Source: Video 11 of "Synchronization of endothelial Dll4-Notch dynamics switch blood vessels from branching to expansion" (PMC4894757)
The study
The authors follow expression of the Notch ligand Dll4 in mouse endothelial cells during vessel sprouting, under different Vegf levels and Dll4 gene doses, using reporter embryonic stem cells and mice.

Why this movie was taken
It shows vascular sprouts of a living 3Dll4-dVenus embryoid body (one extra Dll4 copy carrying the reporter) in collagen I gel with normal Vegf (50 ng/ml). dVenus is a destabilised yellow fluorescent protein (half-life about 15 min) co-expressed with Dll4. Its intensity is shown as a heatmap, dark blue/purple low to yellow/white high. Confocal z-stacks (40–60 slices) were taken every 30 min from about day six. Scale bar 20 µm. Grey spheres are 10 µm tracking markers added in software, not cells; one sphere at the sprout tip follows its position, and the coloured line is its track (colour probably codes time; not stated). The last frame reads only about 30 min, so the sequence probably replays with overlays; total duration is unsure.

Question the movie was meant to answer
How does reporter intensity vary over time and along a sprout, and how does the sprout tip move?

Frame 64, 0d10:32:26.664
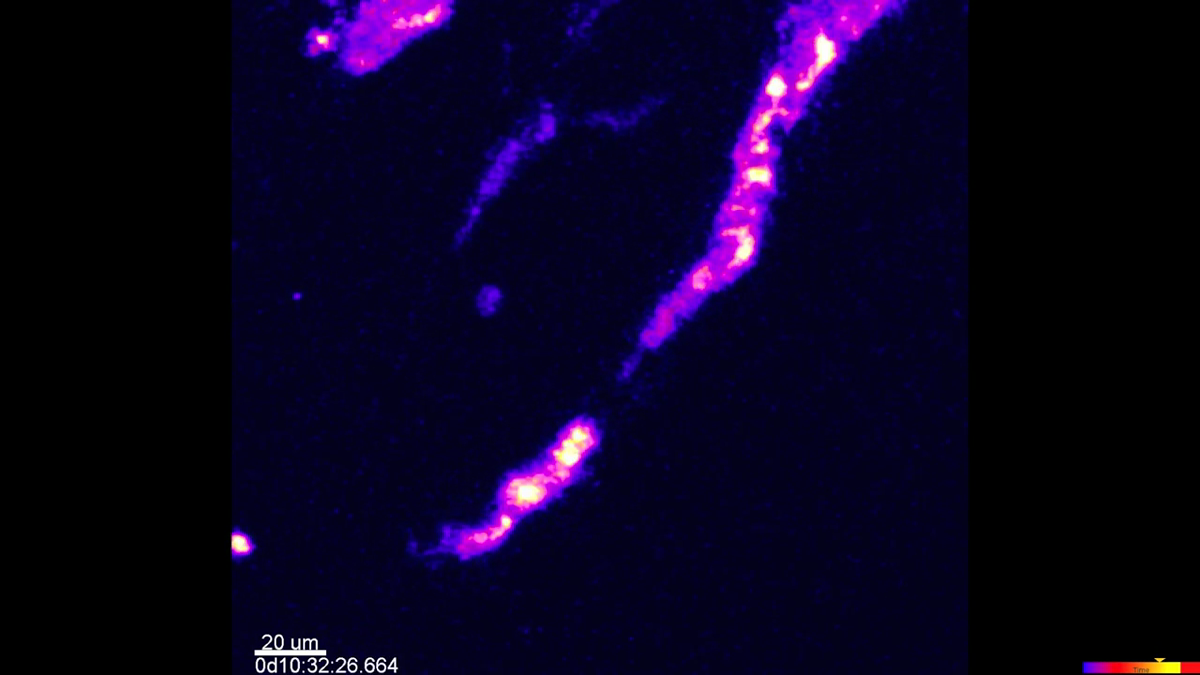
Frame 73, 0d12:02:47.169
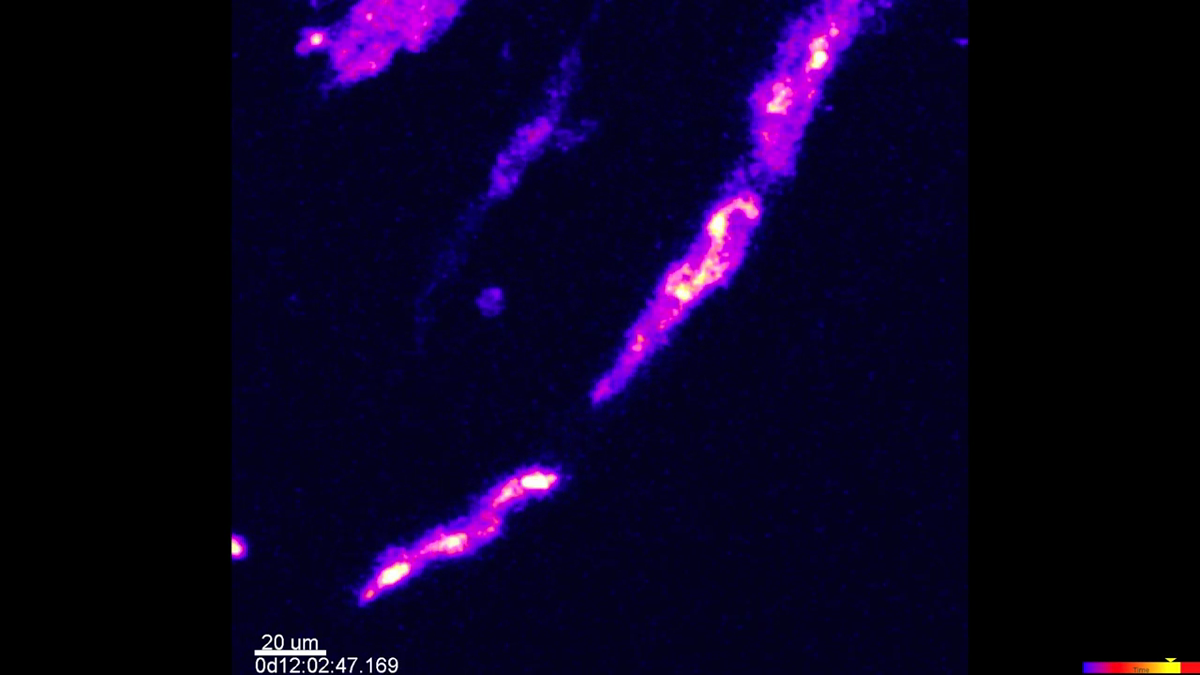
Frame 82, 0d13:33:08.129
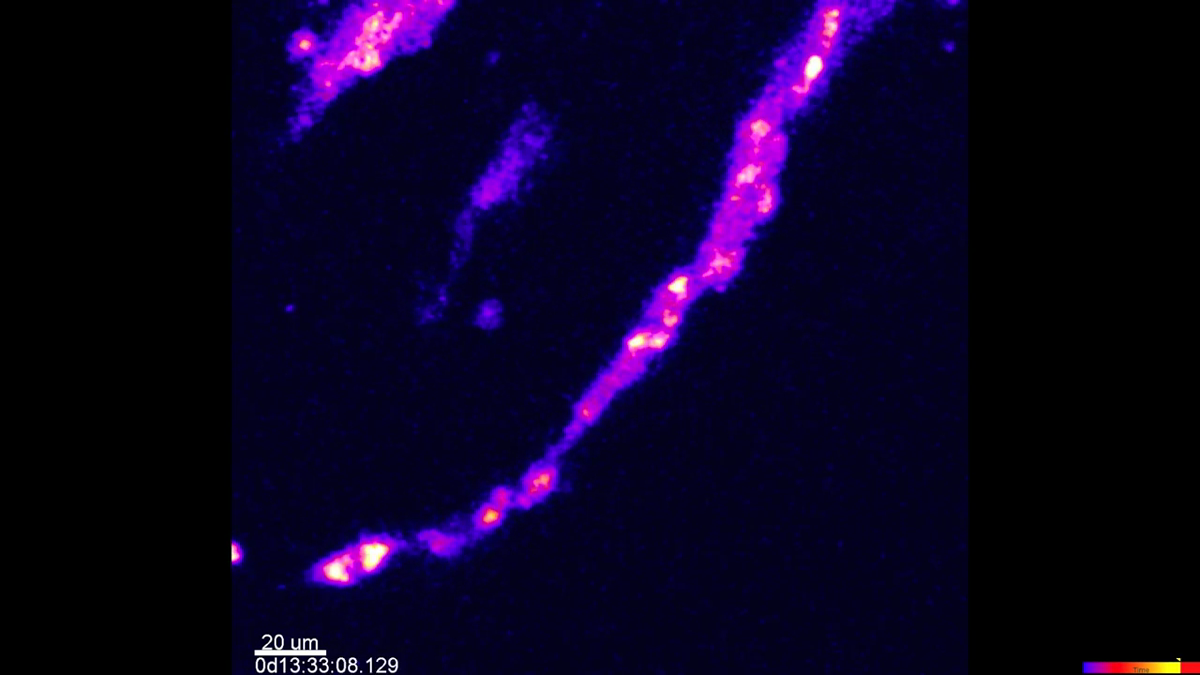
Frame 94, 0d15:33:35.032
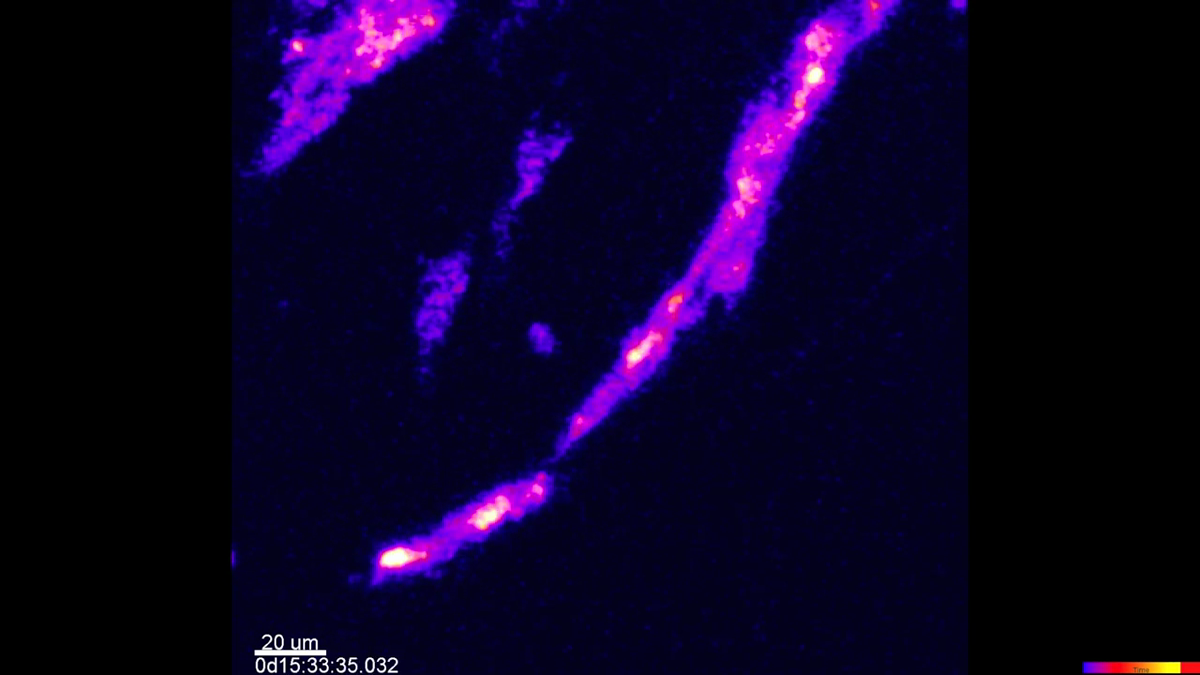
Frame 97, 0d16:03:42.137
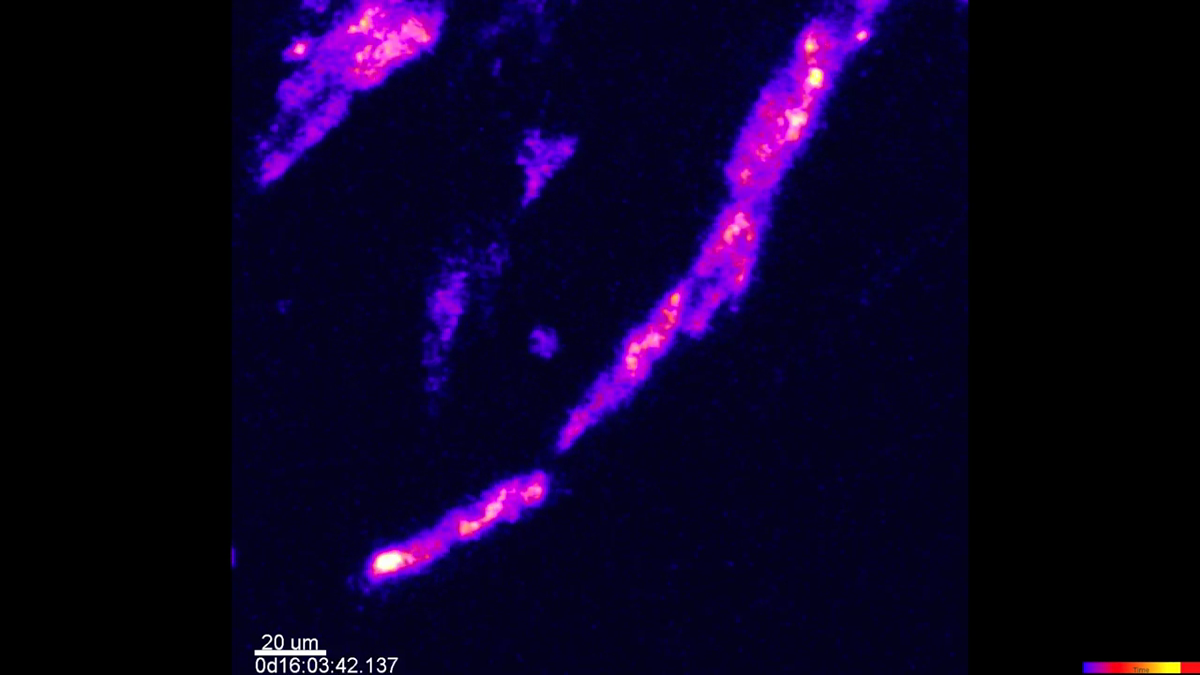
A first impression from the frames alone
Reporter dominance in the leading pair flips from rear to front within about 1.5-2 h. Seen: at 11 to 12.5 h the pair's rear carries a very strong compact dVenus patch. By 13.5-14 h the rear is weak and beaded while the compact front body is the brightest part, and the front stays brightest to 16 h. The rear's signal falls as the front's rises, across a thin weak link. Established: dVenus has a half-life of about 15 min, so the interval allows real loss and renewal, and Dll4-Notch lateral inhibition can exchange high and low states between neighbours. Inference: if the two ends are separate cells, this resembles a reciprocal Dll4 switch. Front compaction or forward flow of cytoplasm in one stretched cell could mimic it. The notes treat the rear loss and front gain separately, but the inversion as a pair is the movie's best candidate for a local switch.

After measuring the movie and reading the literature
Rear reporter fades; front gain is unproven
At the tip of one growing mouse vessel sprout, the back of the leading body loses over a third of its Dll4 reporter signal in about 1.5 hours, while the front mostly stretches and bunches up again, so a signalling swap between the two is not shown.

The tests that would prove a switch between cells (membrane or nuclear marker, volume marker, Notch inhibition) cannot be run on this movie. It offers one event in one sprout.

A sprout growing under normal Vegf carries a leading body separated from the stalk by a dim gap. The first reader saw the Dll4 reporter switch from rear to front between about 11 and 14 h and suggested a reciprocal Notch switch.

The rear loss is real. The rear half falls from 43.5k to 26.9k between 12.0 and 14.1 h, a 38% drop, or 45% if clipped pixels were twice as bright. Signal behind the front-most 40k falls at nearly constant area, so spreading in the image plane does not explain it. The stalk stays steady, which argues against bleaching or whole-field defocus.

The front gain is not established. Both ends were similarly bright from 11 to 12.6 h, so the rear was not dominant just before. The front half measures 47.6k at 11.5 h, 44.8k at 12.0 h and 43.3k at 14.1 h. Its material stretched to 42 um at 13.1 h and bunched to 25 um at 14.1 h, returning to the density it had at 11.5 h. Halves were equal again by 15.6-16.1 h.

Some results go against this reading. From its low at 13.1 h the front half rises 11%, or 27-43% if the display hides brighter pixels. An earlier split at the waist exaggerated the compaction because the waist moved; I withdraw it. The middle third empties as the front third fills at 13.1-13.6 h, which fits forward movement, but the total falls about 19% from 12.0 to 13.6 h, so movement alone is not enough.

The body probably contains two cells, since a bright fragment left the stalk and joined the leader at 5-6 h. Whether the later neck divides those cells is untested.

Front/rear reversals occur in 3 of 3 other sprouts measured, including one under high Vegf. One crossing is therefore weak evidence for exchange.

The paper already reports asynchronous neighbouring volumes and plots this movie. In Figure 4-figure supplement 2 b', one sphere falls from 12 to 13 as its neighbour rises; the overlay suggests the rear patch and the gap behind it (inference). Modelling has considered two-cell switching.

Verdict: rear-only dimming is seen, its cause is untested, and a reciprocal switch is neither shown nor excluded.

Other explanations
1. True reciprocal Dll4 switch between two cells (about 15%). For: two cells are likely present; the rear falls about 40% within what a 15-min half-life allows; the front rises 11-43% from 13.1 to 14.1 h. Against: most of the rear fall (43.3k to 27.9k, 12.6-13.6 h) comes with at most a small unclipped front rise; both ends were equally bright before; halves equalise by 15.6 h. Not tested: cell identity, Notch dependence.

2. Two unsynchronised fluctuations, rear down and front slightly up independently (about 15%). For: the authors' general result; front/rear reversals in 3 of 3 other sprouts. Against: nothing decisive; it differs from the favoured account mainly in the front change.

3. Cells sliding past each other, or cytoplasm moving forward in one stretched cell (about 7%). For: parallel bodies at 6-8 h; middle third empties as the front third fills, 13.1 to 13.6 h. Against: total is not conserved from 12 to 13.6 h; no crossing seen at 30-min sampling.

4. Display or local focus artefact (about 3%). For: clipped heatmap, projection. Against: stable stalk, dimming over several time points.

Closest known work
Nearest: PMC4894757 (source, opened). Same movie and reporter; reports asynchronous neighbour fluctuations and plots antiphase sphere pairs. Left as new: only a separate front/rear measurement of this one event with a clipping check.

PMC5113036 (opened in passages): two-cell endothelial model whose states can switch when positions or outside Dll4 change; same idea, no imaging.

PMC4654812 (opened in passages): simulated tip overtaking, with Dll4-Notch letting whichever cell reaches the tip take the tip state; no reporter imaging.

PMC4961802 (abstract only): endothelial rearrangement and tip competition.

The 2010 tip-competition paper was not found in the open search.

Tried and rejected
Bleaching and whole-field focus loss: stalk signal stable. Repeated frames: each time point is shown three times and the series replays with overlays, so only frames 1-97 were measured. Waist-based split: withdrawn as evidence for compaction because the waist moved; replaced by halves and a mass-anchored front with debris excluded. Pure forward flow of conserved signal: rejected for 12-13.6 h, total falls about 19%. First Video 7 series spoiled by scale bar and overlay frames, redone. Infinite ratios from gaps or isolated tip fragments ignored. A check main-movie rows before 13 h include debris and were replaced by a check.

